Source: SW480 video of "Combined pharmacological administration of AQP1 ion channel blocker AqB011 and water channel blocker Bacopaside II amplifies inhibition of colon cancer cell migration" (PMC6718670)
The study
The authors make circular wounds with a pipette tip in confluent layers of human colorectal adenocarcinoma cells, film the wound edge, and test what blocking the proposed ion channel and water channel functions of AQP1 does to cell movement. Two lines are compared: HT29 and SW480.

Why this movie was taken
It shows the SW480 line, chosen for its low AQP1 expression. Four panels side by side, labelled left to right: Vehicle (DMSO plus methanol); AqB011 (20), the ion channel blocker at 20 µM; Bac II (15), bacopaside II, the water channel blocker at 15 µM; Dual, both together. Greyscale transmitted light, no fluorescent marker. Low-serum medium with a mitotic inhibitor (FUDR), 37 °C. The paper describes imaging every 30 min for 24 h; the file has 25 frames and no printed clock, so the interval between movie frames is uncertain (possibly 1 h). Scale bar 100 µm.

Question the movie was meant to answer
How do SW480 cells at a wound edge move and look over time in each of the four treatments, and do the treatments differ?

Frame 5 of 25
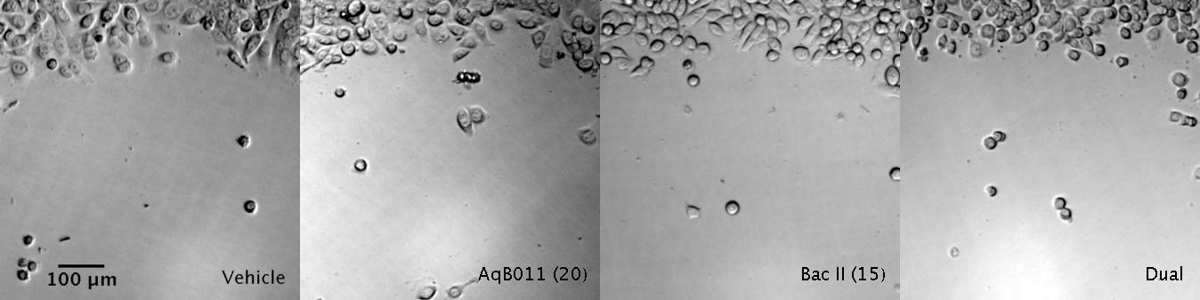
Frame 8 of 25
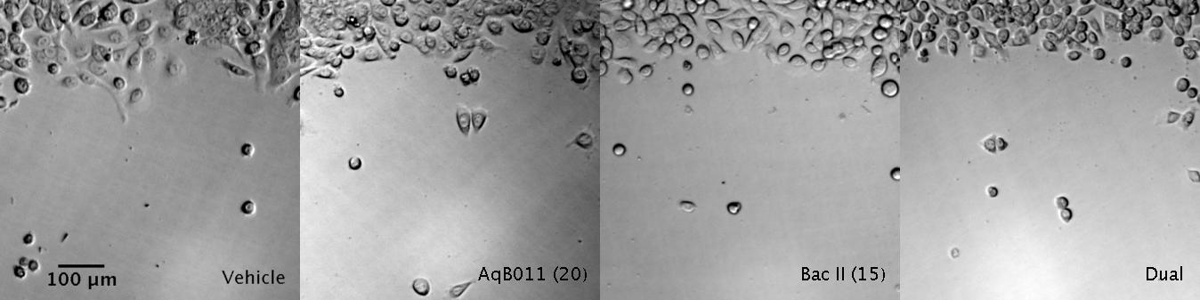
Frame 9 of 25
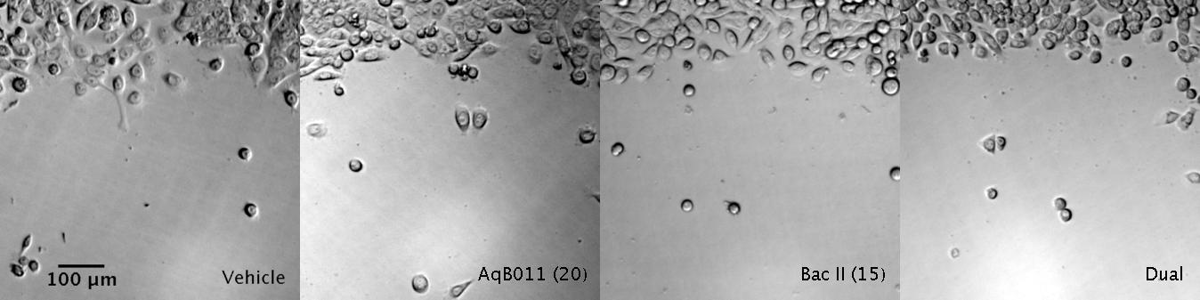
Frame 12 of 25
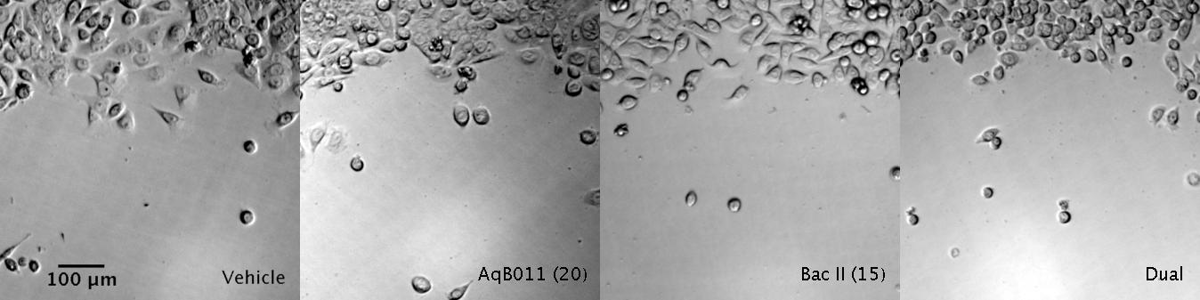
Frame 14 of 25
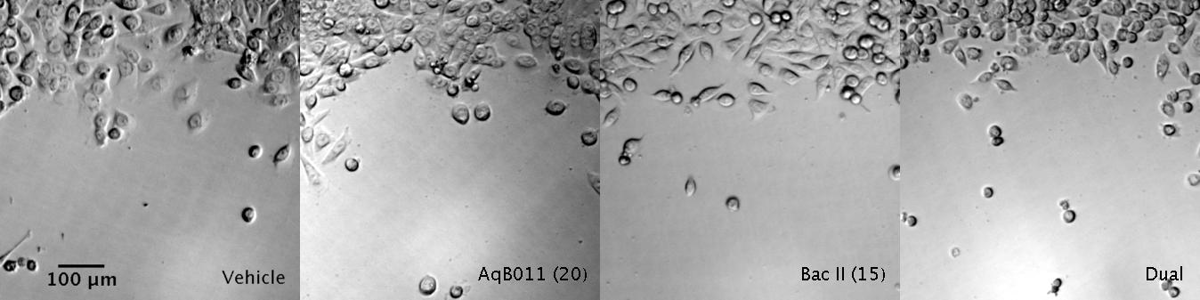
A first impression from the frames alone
The bacopaside panels may lag because fewer cells leave and stay out, not because each mover is slow. The notes record single Dual and Bac II runs of roughly 50-80 µm per observed step, in the same range as Vehicle leaders, while most Dual cells stay compact and in place. Net cover still grows only about half as much. Inference: treatment could change the fraction of motile cells, run duration or filling in behind runners, leaving peak traction intact. A population mean of wound area would hide this, and it points to adhesion or cell health more than to a water-driven protrusion limit.

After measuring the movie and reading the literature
Two drugs together leave more edge cells still
In this one field per treatment, both drugs together left 161 of 553 wound-edge cell steps moving against 259 of 479 in the control, while a few Dual leavers still moved fast; bacopaside II alone did not reduce the moving share after the first third.

Two limits come first. There is one field per treatment, so no drug effect can be established here, and full single-cell tracks failed at 1 h gaps. All counts are cell-steps, not independent cells.

The first reader saw bacopaside-treated SW480 margins gain about half the ground of control although single cells ran as fast, and proposed fewer movers rather than slower ones. The observation holds: covered depth grew 223 µm in Vehicle, 127 in Bac II and 130 in Dual, while the 2 Dual leavers followed by hand each made a step of 54-56 µm.

The interpretation fits Dual and not Bac II. In Dual, 161 of 553 margin steps were moving against 259 of 479 in Vehicle, lower in every third of the movie and of the field; over three hours 220 of 356 tracks shifted less than 10 µm, against 64 of 268. Slowing Vehicle uniformly does not yield so many still cells over the whole run, but in the last third the two models are hardly separable, and an in-place score barely separates the panels by then. Automatic speeds of Dual movers are close to a false-match null, so "speed spared" rests on two cells.

In Bac II, 181 of 258 steps after the first third were moving, against 191 of 319 in Vehicle: the reader's own refutation condition. What is lower is outward progress per path, 0.25 against 0.47. This is absent in the middle third, overlaps AqB011, and is not a loss of short-term persistence (0.72 against 0.76), a reading I tested and dropped. Leavers gather in clumps late, seen but not counted.

HT29, the one other movie, also shows still Dual cells and Bac II nearer Vehicle.

The source paper already plots unreduced total distance with displacement cut only by the combination, and states that directionality suffers. It finds no SW480 closure block by Bac II alone, so this Bac II lag is probably a feature of the field. Moving share and onset are not reported.

The strongest rival is field variation: AqB011, inactive in this line, also began slowly and caught up. Crowding contributes but does not suffice. Health stays open: bacopaside II at this dose vacuolates SW480, viability was near normal in the combination, and bacopaside alone is not shown in that figure. Adhesion, health and water flux are untested. What remains is modest: the two bacopaside panels should not be pooled, and replicate fields scored for onset and outward bias would decide.

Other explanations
1. FIELD-TO-FIELD VARIATION. For: AqB011 also starts slow and ends level with Vehicle; the paper finds no closure block by Bac II alone in SW480 (Fig 3D, n = 14, wide spread), so this Bac II lag is probably not typical. Against, for Dual: Fig 3D shows about 50% block (n = 13) and HT29 Dual is still too. About 35% for Dual, 60% for Bac II.
2. UNIFORM SLOW-DOWN in Dual. For: not clearly separable in the last third; strict movers slightly slower. Against: whole-run step shape, 2 fast hand tracks. About 25%.
3. CROWDING. For: more close neighbours in Dual (1.7 against 1.1-1.3); its moving share falls with neighbours (0.32 to 0.22). Against: still lower with few neighbours, 0.32 against 0.54. Contributor, about 15% as sole cause.
4. CELL HEALTH. For: bacopaside II at 15 µM or more gives vacuoles from 6 h, G2/M arrest and apoptosis in SW480; some Dual leavers flatten, turn granular and halt. Against: combined-treatment viability 96% (Fig 4), though Fig 4 has no bacopaside-alone bar. Open, about 30%, not exclusive.
5. TRACKING BIAS. Pass rates per step are similar (0.71-0.80), but 3-h chains pass in 356/631 Dual against 268/571 Vehicle, which favours still cells. It can inflate the 3-h stillness, less the one-step result. About 10%.

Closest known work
Nearest: PMC6718670 (source, opened): same cells and drugs; reports distance against displacement and reduced directionality. Left as new: the lower moving share and later onset in Dual, in one field.
PMC6070819 (passages read): bacopaside II at 15 µM or more in SW480 gives early vacuoles, G2/M arrest and apoptosis; no single-cell motion in the passages read.
PMC8148107 (passages read): bacopaside I plus II reduces HT29 circular wound closure, with calcium flux; no single-cell motion in the passages read.
PMC6803832 (opened, only the opening returned): bacopasides I and II reduce breast cancer migration and invasion.
PMC5877514 and PMC6679393 (abstracts only): endothelial scratch closure under bacopaside II; separate control of speed and directionality in Dictyostelium.

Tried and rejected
Lost short-term persistence in Bac II: rejected, 3-h net/path 0.72 against 0.76 (125 and 133 moving chains). First matching over all detections included specks and settled cells; repeated on sheet margin only. Distant-frame null showed many false long matches, so automatic mover speeds were down-weighted and a strict cut-off run. A visual check of random calls found mostly right stills, mixed long steps and a few background points. Off-sheet cells: moving share alike in all panels (0.16-0.21), but this mixes leavers with settled debris cells. Crowding insufficient. Per-cell run length and lifetime tracks could not be obtained at 1 h gaps.

